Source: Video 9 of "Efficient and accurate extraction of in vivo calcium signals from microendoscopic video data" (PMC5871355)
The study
The authors present CNMF-E, a computational method that models a one-photon microendoscope recording as background, individual neurons' calcium signals and noise. They test it on simulated data and on recordings from several mouse brain areas.

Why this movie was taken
It is the ventral hippocampus example. Amygdala-projecting neurons in ventral CA1 express the calcium sensor GCaMP6f (brighter when calcium rises), imaged at 15 frames per second through a 0.5 mm GRIN lens with a head-mounted microscope while the mouse explored an elevated plus maze. Six panels show the same field. Top: raw data; raw minus estimated background (X 3); residual after background and denoised signals are removed (X 3). Bottom: estimated background; denoised neural signals (X 3); demixed signals, with pseudocolours for different extracted components. In the other five panels, colour appears to code intensity (blue low, yellow high). The printed clock runs from 0.07 to 598.87 s. No scale bar.

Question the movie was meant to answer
How is the recorded fluorescence divided between background, individual components and residual, and where and when does each change?

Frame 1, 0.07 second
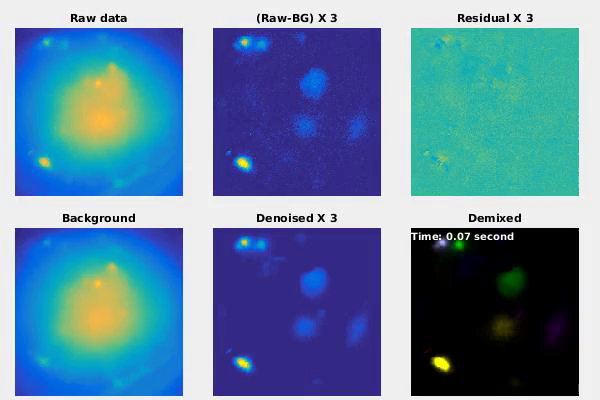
Amygdala-projecting neurons of ventral CA1, probably mostly pyramidal cells, belong to a projection that other work ties to contextual fear memory (PMC7359370); ventral hippocampus more broadly is linked to anxiety-related behaviour, which the elevated plus maze engages. When such a neuron fires, calcium enters through voltage-gated channels and GCaMP6f brightens within tens to hundreds of milliseconds, then dims as calcium is pumped out. One-photon light also excites neuropil and cells above and below focus, so each neuron's transient sits on a large shared glow. The experiment asks whether that glow can be separated from individual cells' signals.

At this moment a sparse set of components carries signal. The strongest is a compact, probably in-focus soma near the edge of the field; a close pair near the opposite edge is also active, with one partner brighter. Three broader, fainter components are probably blurred cells out of focus. A single frame cannot tell whether any of them is rising or decaying.

Most raw fluorescence is the broad central dome, reproduced in the background estimate. Two bright spots on the dome also fall into background, so they probably reflect steady fluorescence rather than current transients. The residual is nearly flat, with weak mottling at the pair and the brightest soma, perhaps from slight movement or imperfectly modelled cell shapes.

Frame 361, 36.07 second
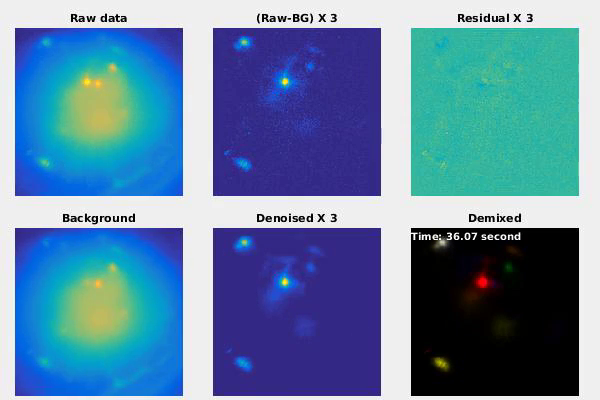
Different neurons take turns being active, each on its own time course, as expected from brief firing bouts rather than shared brightening. The broad component below the dome's upper edge surges first, peaking near 4 s together with a slender oblique component, perhaps a process, that is gone by 5 s. The broad one halves in about 2 s and fades over about ten, so it is probably a blurred cell or several. The edge soma that dominated at the start fell by 6 s, rose again near 14 and 23 s and is dimmer now, so it has fired in at least three bouts. A compact soma on the dome's flank was bright at 6 s, dark by 12 s and is now the strongest signal. A thin streak leads away from it, perhaps a dendrite, and a diffuse halo around it is partly assigned to other components.

Both steady spots also produce extracted transients, the upper-edge one near 28-30 s and the other near 31 s, so only their baselines belong to background. The dome brightened near 22 s and is now dimmer than at the start in both raw and background, perhaps from less neuropil activity, altered blood flow or bleaching. The residual remains nearly flat.

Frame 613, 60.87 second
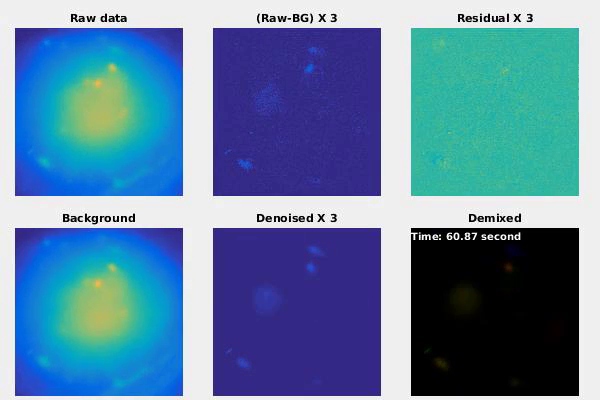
The population moves from a bout of strong firing into a quieter spell, with neurons taking separate turns. The flank soma lost most of its signal within 4 s, was undetectable by 44 s, then showed a weaker transient near 48 s, probably from fewer spikes. By then its neighbour, the soma at the dome's upper edge and one of the steady spots, was the strongest source, having peaked near 46 s. It had dimmed by 53 s as the elongated component beside it brightened, and both have since faded, so these adjacent sources keep different time courses. One edge component dipped at 44 s, recovered and is fading again, which suggests repeated firing. The upper-corner soma has faded to nothing.

The dome's other steady spot gave transients near 41 and 47 s, so both spots are probably neurons with a bright baseline. A broad component on the dome's flank, seen faintly near 8 s and between 28 and 44 s, returns now, perhaps a blurred cell.

The dome still dominates raw and background but is dimmer than at 36 s, while the residual shows only weak mottling at some components. Pseudocolours changed between 36 and 40 s, so position identifies cells better.

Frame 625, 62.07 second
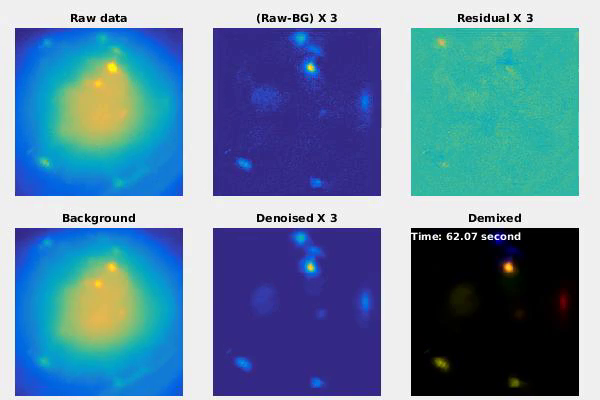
Several amygdala-projecting neurons became active almost together, ending the quiet spell within 1.2 s. The soma at the dome's upper edge rose most, while a top-edge component, two components near other edges and the elongated neighbour also brightened. Such a fast rise fits GCaMP6f reporting new spike bursts, and the overlap probably reflects shared input or a common behavioural state, though chance coincidence is possible. This qualifies the earlier picture of neurons taking separate turns.

The dome brightened too, by about 14% of its displayed level, in both raw and background, perhaps from neuropil and out-of-focus cells joining in. But the broad flank component changed little, and the dome's other steady spot brightened in the background without an extracted transient, so the shared glow and cellular signals are not simply scaling together.

The residual is still mostly flat, but a compact positive spot has strengthened at the upper-corner soma, which has just fallen silent. Raw fluorescence there is no higher than the background estimate, so the spot does not mark a missed cell. More likely the background is overestimated there and the fitted signal has dipped below the display floor.

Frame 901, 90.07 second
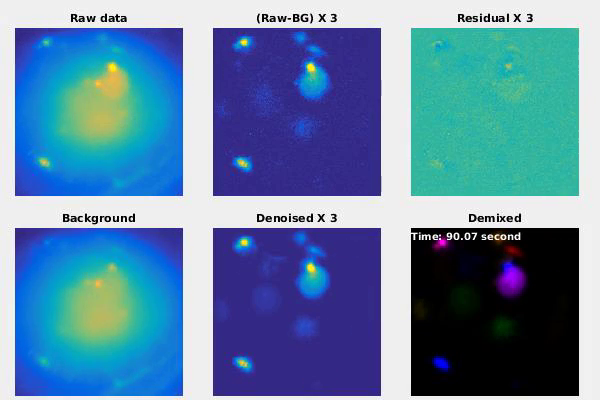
Activity builds from the brief shared burst into longer firing, with stronger bursts near 82 and 88 s. The right- and bottom-edge components lost their first signal within 5 s but fired again, near 82 and 69 s respectively. The upper-edge soma stayed bright throughout, often at the display ceiling, and the lower-corner soma strengthened and remained active. In CA1 dendrites, GCaMP6f signals from five-spike bursts halve in roughly 0.3 s (PMC5138832), so signals lasting over 20 s probably reflect repeated spiking. A diffuse central component emerged over about 10 s and persisted, and the upper-corner soma resumed firing near 64 s.

The large rounded component directly below the upper-edge soma, the one that surged at 4 s, returned at 82 s and more strongly at 88-89 s, and is already fading. Its breadth suggests an out-of-focus neuron, though several blurred cells could contribute.

At 82 s the dome was brighter in raw and background than at any earlier moment, while the elongated neighbour and right-edge cell fired, perhaps because neuropil joined in. By 90 s the background has dimmed while the rounded component still stands out in raw, so the model separates it from both the shared glow and the overlapping soma. Weak residual at both suggests an imperfect fit.

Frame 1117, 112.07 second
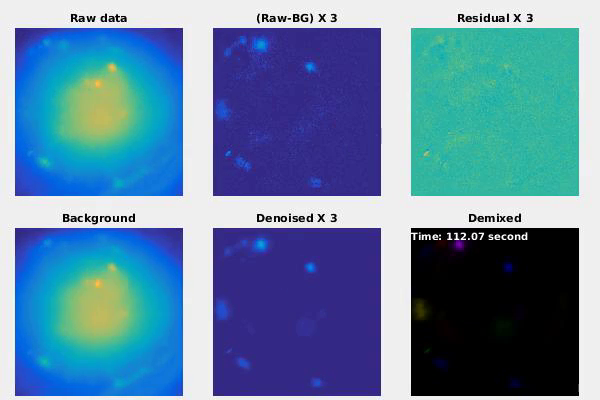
The ensemble falls quiet as the longer firing bouts end one by one. The large rounded component lost much of its signal within 4 s, then faded slowly until it was barely detectable by 104 s. Its surge at 4 s also halved within a few seconds and tailed off over about ten, so the tail may be this source's own slow decay rather than dwindling spikes. The overlapping upper-edge soma dimmed near 99 s, fired again at 101 s and then declined, which supports treating the two as separate sources. The lower-corner soma dimmed sharply by 94 s, the upper-corner soma more gradually.

By 112 s the upper-corner soma's partner from the opening pair has become active again after about 90 s of silence, and a left-edge component that fired near 105 s has fired again. Raw data show both corner neighbours at distinct positions, so the partner is a separate source rather than tissue movement.

The dome persists with little change in raw and background while cellular signal falls. Residual mottling at the rounded component has cleared, but a small sliver near the lower corner now leaves a bright residual, suggesting that the model captures only part of its signal.

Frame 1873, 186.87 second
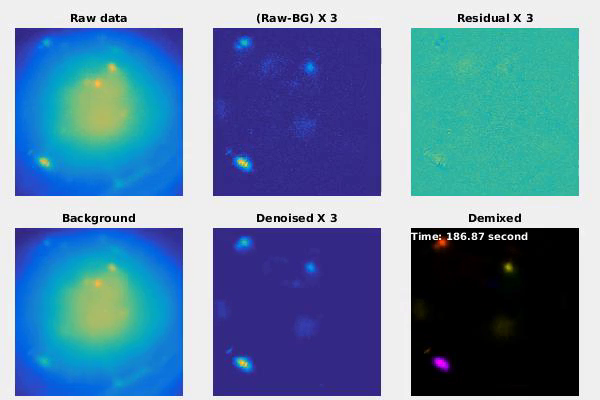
Activity passes through several small groups of neurons, then builds to a shared burst near 175 s before one soma is left firing strongly. Elongated components beside the upper-edge soma were active near 122-124 s. The rounded component fired near 116 and 133 s while the overlapping soma was weak, and now the soma is active with almost no rounded signal, so the two really do vary independently. A broad component low on the dome's flank appeared near 149 s and was gone by 162 s.

The rounded component surged again at 168 s with little else strongly active, so it was already fading at 175 s when the upper-edge soma, the flattened component on the dome's upper flank and the lower-corner soma were bright together, probably from shared input. The bottom-edge cell followed at 178 s with its strongest transient so far. All but the lower-corner soma had dropped within 12 s. That soma, undetectable at 137 s, has been active since about 154 s, which suggests repeated spiking.

The background dome rose and fell with the burst, perhaps as neuropil joined in, yet the soma's large transient stayed in the extracted signal. The sliver's residual has cleared, while weak mottling at the lower-corner soma and upper dome suggests slight underfitting.

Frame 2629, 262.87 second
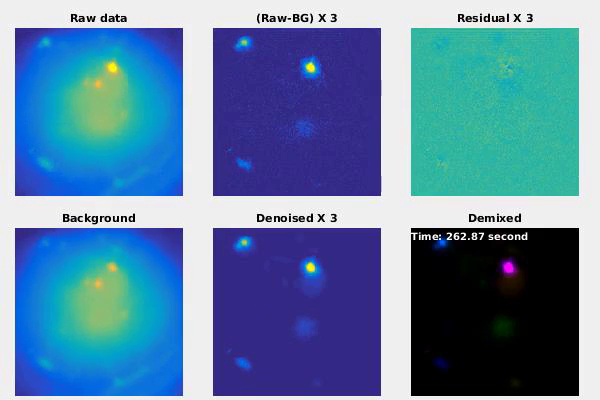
Activity opens with a surge of the rounded source and ends in one compact neuron. At 188 s, about a second into this interval, the rounded component surged to one of its strongest levels and halved within about 2 s. The slender oblique component flashed with it, as at 4 and 88 s, so they may be parts of one neuron or share input. The dome's other steady spot fired then too, and again near 206 and 249 s, consistent with a neuron that has a bright baseline.

Three diffuse components were active together at 212 s, with both corner somas bright, while the dome also brightened, perhaps through shared input. By 225 s the large rounded component dominated the dome's upper edge, with almost no signal from the overlapping soma. At 263 s this has reversed: after transients near 194 and 234 s, the soma is the strongest source and the rounded component is faint, again supporting two separately firing sources.

The lower-corner soma fired in repeated bouts, while the upper-corner source stayed active throughout. The upper-edge soma's current rise comes as the background dome is dimmer than at 212 s, so the shared glow does not explain it. Mottled residual there suggests slight movement or an imperfectly modelled shape.

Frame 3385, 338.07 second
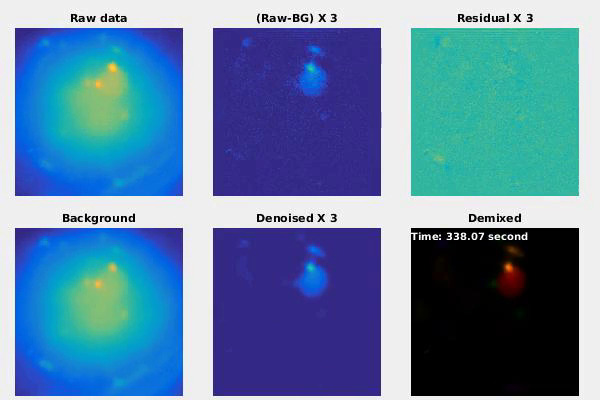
The ensemble fires another broad burst, runs down to near silence, then restarts in one cluster. Near 266-269 s, before the burst, the residual became patchy at the corner and upper-edge somas; the largest measured image shift falls at 266 s, so slight movement probably contributed. By 275 s the upper-edge soma had been joined by the upper-corner pair, the flank soma, and right-edge and lower-corner cells. This probably reflects shared input, perhaps linked to behaviour that these panels do not show. The dome brightened in both raw and background, perhaps as neuropil joined in.

The burst did not end uniformly: at 288 s the upper-edge soma had dimmed while the lower-corner soma and central diffuse component had strengthened. By 313 s the upper-corner source was almost alone, and it too has now nearly faded.

Near 329 s the large rounded component surged together with the slender oblique component, and the bottom-edge cell and elongated neighbour peaked within 2 s. Raw fluorescence there rose about five times as much as the background, so the surge was mostly assigned to cells rather than shared glow. By 338 s the rounded component and elongated neighbour are fading while the overlapping upper-edge soma brightens, another sign of separate sources.

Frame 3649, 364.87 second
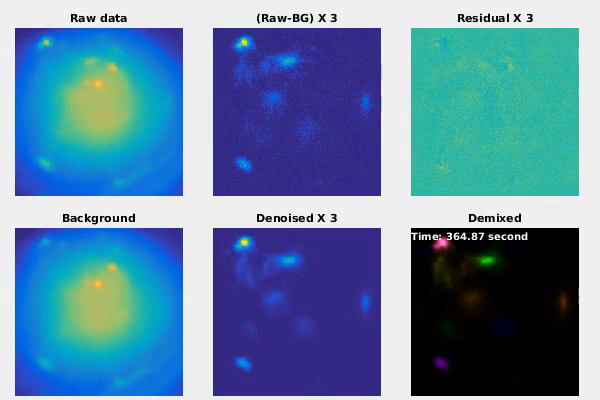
The ensemble restarts and then hands activity from the dome's upper edge to dispersed cells. At 343 s the rounded component had faded while the overlapping soma stayed bright; a new rounded surge at 345 s reversed this, and by 347 s the elongated neighbour was strongest. Opposite changes within 4 s again argue for separately firing sources. Components at both side edges and the lower corner were also active at 347 s as the dome brightened, probably through shared input.

The rounded component then dimmed over more than ten seconds and is now undetectable, whereas the upper-corner soma strengthened by 352 s and has stayed bright, probably through repeated spiking. A broad component on the dome's flank, probably a blurred cell, fired its strongest transients so far near 349, 355 and 363 s, brightening the raw dome locally.

After a quieter moment near 360 s, the flattened component on the dome's upper flank fires again, and right-edge and lower-corner cells return. The dome brightens mainly in the background, perhaps with neuropil, while faint residual mottling around the now-silent upper-edge soma suggests a strained background fit.

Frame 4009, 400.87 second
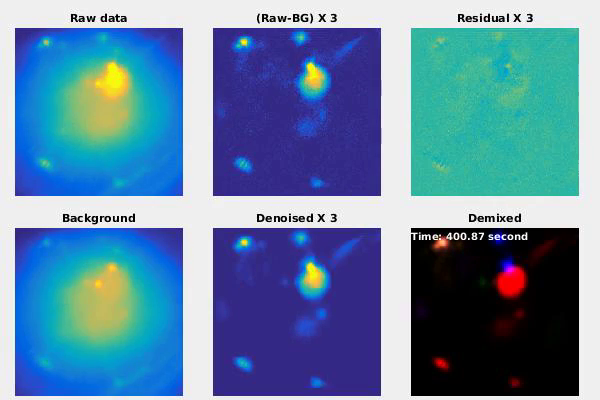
The ensemble narrows to a few repeatedly firing neurons, then a large burst recruits overlapping cells within 6 s. The upper-edge soma, silent at 365 s, was strong at 371 s, weaker at 377 s, strong again at 383 s and faint by 395 s, probably reflecting separate spike bouts. The upper-corner soma stayed active throughout; the lower-corner soma fired repeatedly but was nearly silent at 399 s. The flattened component and right-edge cell lost their signal by 377 s and gave one weaker transient each near 380 s.

By 401 s the large rounded component has surged from near-undetectable and the overlapping soma is bright again. Top-edge and bottom-edge cells and the lower-corner soma are also active, suggesting shared input. The slender oblique component flashes with the rounded surge, as it did at 188 and 329 s, so it may be a process of the same neuron. The soma had fired for many seconds without the rounded source, so their overlap now need not mean one cell.

Most of the surge is assigned to components, but the background dome also brightens and spreads toward it, by less than half as much as raw, from recruited neuropil or leaked cellular signal. Opposite-signed residual there shows an imperfect fit.

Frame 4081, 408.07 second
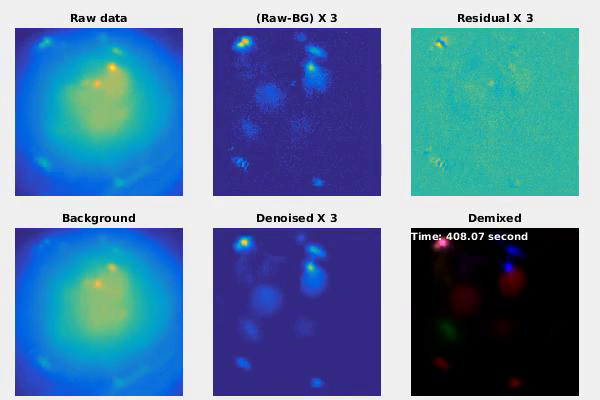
The large burst decays, and within seconds a different, weaker group of neurons starts firing. The slender oblique component was gone within 1.2 s, whereas the rounded component halved in 2-3 s and is still faintly visible. The slender one has come and gone this briefly with most large rounded surges, so it may be a thin process that clears calcium faster than the cell body. The rounded source's fade resembles its earlier ones, which fits a fixed slow decay of the cell or sensor better than dwindling spikes. The upper-edge soma has dimmed too, but stayed bright to about 406 s.

A diffuse component on the dome's flank appeared faintly at 406 s, and by 407 s a larger rounded one beside it and an elongated source just above the upper-edge soma had joined. At the upper corner, the demixed hue shifts while other components keep theirs, so the balance between overlapping neighbours has probably changed.

The background's spread toward the burst retracted within 2 s, faster than the rounded component faded, so the two were not simply scaling together. Residual there has mostly cleared, but paired positive and negative residual at the upper-corner source and stripes at the lower-corner soma suggest imperfect cell shapes, since no whole-field shift is measurable.

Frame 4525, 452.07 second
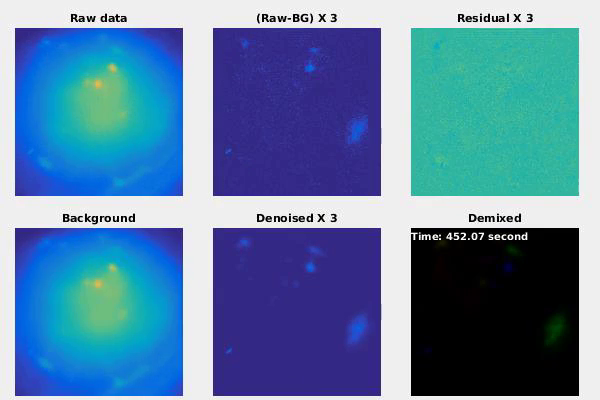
The ensemble winds down from the burst in staggered bouts, leaving mostly weak activity. The flank soma and a broad right-edge component fired near 410-411 s. The large rounded component was barely visible at 415 s and undetectable by 423 s, completing its slow decline, while a broad component low on the dome's left flank fired repeatedly until about 430 s. The bottom-edge cell fired near 423 s and more strongly near 435 s. At 430 s a moderate group was active together, including the upper-corner pair, the elongated source above the upper-edge soma, the dome's other steady spot and lower-corner cells, perhaps through shared input. Most had faded by 438 s.

The elongated source was undetectable at 423 s, strong at 430 s, faint at 438 s and brighter again at 445 s, so it probably fired in separate bouts. The broad right-edge component, weakly active at 423 s but gone by 430 s, has returned as the strongest source, with a weak upper-edge soma transient.

The dome is smaller and dimmer than at 408 s in raw and background, perhaps from quieter neuropil on top of a slow decline across the recording, though both steady spots persist. The nearly flat residual suggests easier fitting now; the corner sliver is extracted with little left over.

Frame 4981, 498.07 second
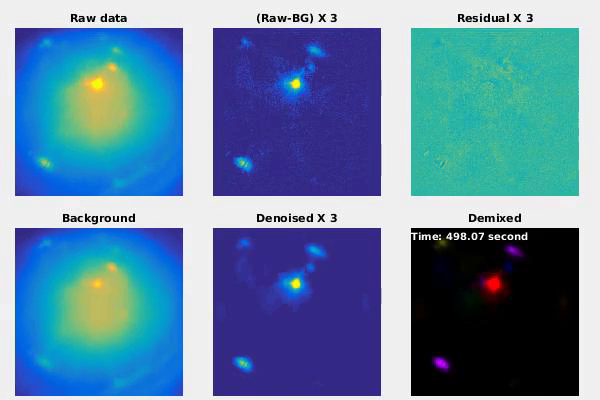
Activity alternates between broad and compact sources, then shifts to the dome's other steady spot. The upper-edge soma fired near 456 s and had largely faded when the large rounded component surged near 459 s, again with a flash of the slender component. The rounded signal had nearly vanished by 475 s as two diffuse flank components became active. At 483 s the rounded component and the soma were bright together, with flank and lower-corner cells active too, perhaps through shared input. By 490 s the soma remained bright while the rounded component was faint, again separating their time courses. The elongated source above them peaked near 494 s as the soma declined.

The steady spot, which earlier produced weaker transients, has risen within about 2 s to the display ceiling and is now the strongest source, strengthening the case that it is a neuron with a bright baseline. Its halo shares the core's demixed hue, so the model probably treats both as one component, perhaps scattered light or blurred processes. The lower-corner soma has strengthened, while the upper-edge soma is weak.

The background dome has brightened and broadened since 490 s, perhaps with neuropil, yet the spot's large transient is mostly extracted. Striped residual at the lower-corner soma and mottling on the upper dome suggest imperfect fitting.

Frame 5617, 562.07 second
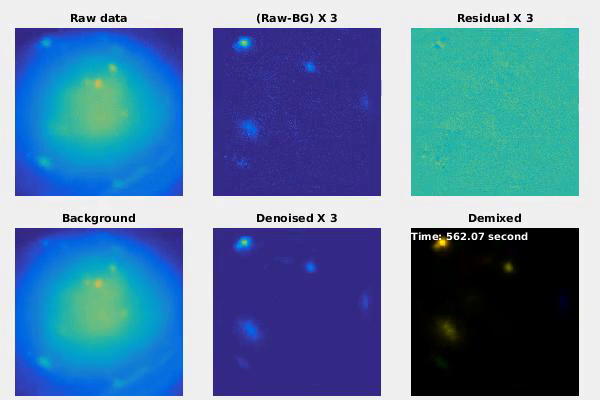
Activity passes from the dome's other steady spot to the upper-edge soma, then narrows to the upper-corner source and a broad component low on the dome's left flank. The spot's large transient was gone by 509 s, though its baseline remains in the background, as expected of a briefly firing neuron that is bright at rest. As it fell, the halo faded in fixed proportion to the core, which supports treating them as one blurred neuron. The upper-edge soma was strong at 509 s, weak at 519 s, strong again from 527 to about 535 s and once more near 544 s, so it probably fired in separate bouts.

The rounded component surged at 525 s, about 2 s before the soma rose, and again near 531 s with the soma and lower-corner cell bright. The elongated source above peaked near 534 s and outlasted them: by 540 s the other three had weakened while it stayed active. The flank soma near 546 s and the steady spot near 557 s then gave brief transients. The broad left component, seen from 519 s, is probably a blurred cell.

The background dome has dimmed and shrunk since 498 s, probably with quieter neuropil. Residual is nearly flat, with mottling at the upper-corner and lower-corner somas.

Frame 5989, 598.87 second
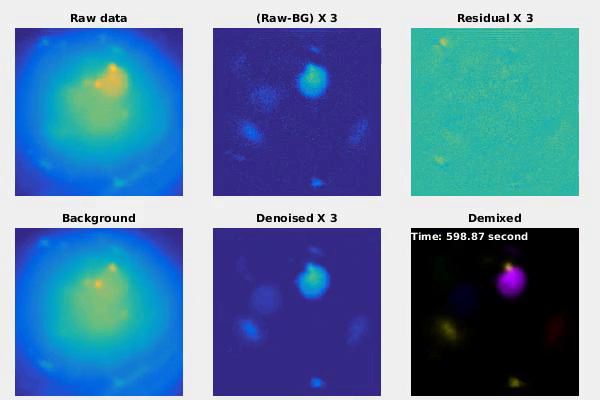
The ensemble fires one more shared burst, falls nearly silent, then restarts around the dome's upper edge. At 564 s the upper-edge soma, top-edge cell and elongated source rose together, and by 568 s the upper-corner and lower-corner somas were bright too, probably through shared input. By 580 s the upper-edge soma was almost silent while the upper-corner soma and several left-side components were active and the dome brightened, mainly in the background, perhaps with neuropil. By 586 s little but the upper-corner source remained.

The upper-edge soma and elongated source then returned near 588 s without the large rounded component, which surged from undetectable at 598 s after both had weakened. These opposite changes, with soma and rounded component now in different demixed hues, again support separately firing sources. Raw fluorescence rose there about five times as much as the background, so most of the surge is assigned to cells.

The upper-corner and lower-corner somas are now silent yet leave compact positive residuals. Raw fluorescence there hardly exceeds the background at the upper corner and falls below it at the lower one, so these residuals do not mark missed spikes. The fitted signals have probably dipped below the display floor.

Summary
Amygdala-projecting ventral CA1 neurons take in calcium when they spike, and GCaMP6f reports this as brief brightening over a large glow from neuropil and out-of-focus cells. Across 599 s, small groups of neurons took turns being active, with shared bursts near 62, 82-88, 175, 275, 347, 401 and 564-568 s and quieter spells between, as near 60, 112, 313-325 and 445-455 s. The upper-edge soma fired repeatedly. The broad rounded component overlapping it, probably a blurred cell or several, was present from the start and surged near 4, 88, 116, 133, 168, 188, 224, 329, 345, 401, 459, 525, 531 and 598 s, often while the soma was doing something different. A slender component flashed at the onset of its larger surges, perhaps a process of the same cell. The upper-corner and lower-corner somas had long active runs, probably from repeated spiking. The central dome was brightest near 82 s, rose and fell with bursts, and sank slowly across the recording, which could include bleaching. Shared input or behaviour could explain the bursts, but these panels do not show the mouse.

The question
The movie answers this partly. Where the fluorescence goes is clear: the broad dome and steady baselines go to background, local transients mainly to components, and little to residual. At every strong rounded surge, raw fluorescence rose there at least twice, often four or more times, as much as the background. Timing is clear to about a second. Separation is imperfect: the background also rose locally at those surges, as at 401 s; patchy residual appeared at the corner somas near 266-269, 408 and 564-571 s; and some compact residuals (62 and 599 s) lie where raw does not clearly exceed background, so they are fitting errors rather than missed cells. Without ground truth, and with pseudocolours that change, the movie cannot prove that each component is one neuron.

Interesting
1. The rounded component halved in 2-3 s and took about 8-17 s to fall to a tenth after every measured surge, longer than most compact cells here (typically 3-7 s) and than GCaMP6f in other work. The same half-time appears in raw minus background, so the fit does not create it. A repeatable decay fits slow calcium clearance or sensor buffering in one cell better than dwindling spikes, but several blurred cells remain possible. I am confident of the fade, unsure of its cause. Two-photon imaging through the lens, or focusing deeper, could resolve it.

2. Two dome neurons stayed bright between transients. They could have high resting calcium, tonic firing or strong expression. I am fairly sure they are neurons, unsure why they are bright. Blocking spikes with local tetrodotoxin, or post hoc measurement of GCaMP level, would distinguish these.

3. Shared bursts often came with a brighter dome: background brightness followed the number of component onsets (correlation about 0.5; time-shifted controls stayed near 0.1). Up to eight components rose within about two seconds near 62 s, more than random alignment of the same traces usually gives. This could be common input tied to arm entry or arousal, blood flow, or cellular signal leaking into background; whole-field movement is less likely, as shifts were at most about half a display pixel. Aligning inferred spikes with tracked position and imaging a calcium-insensitive fluorophore would test it.

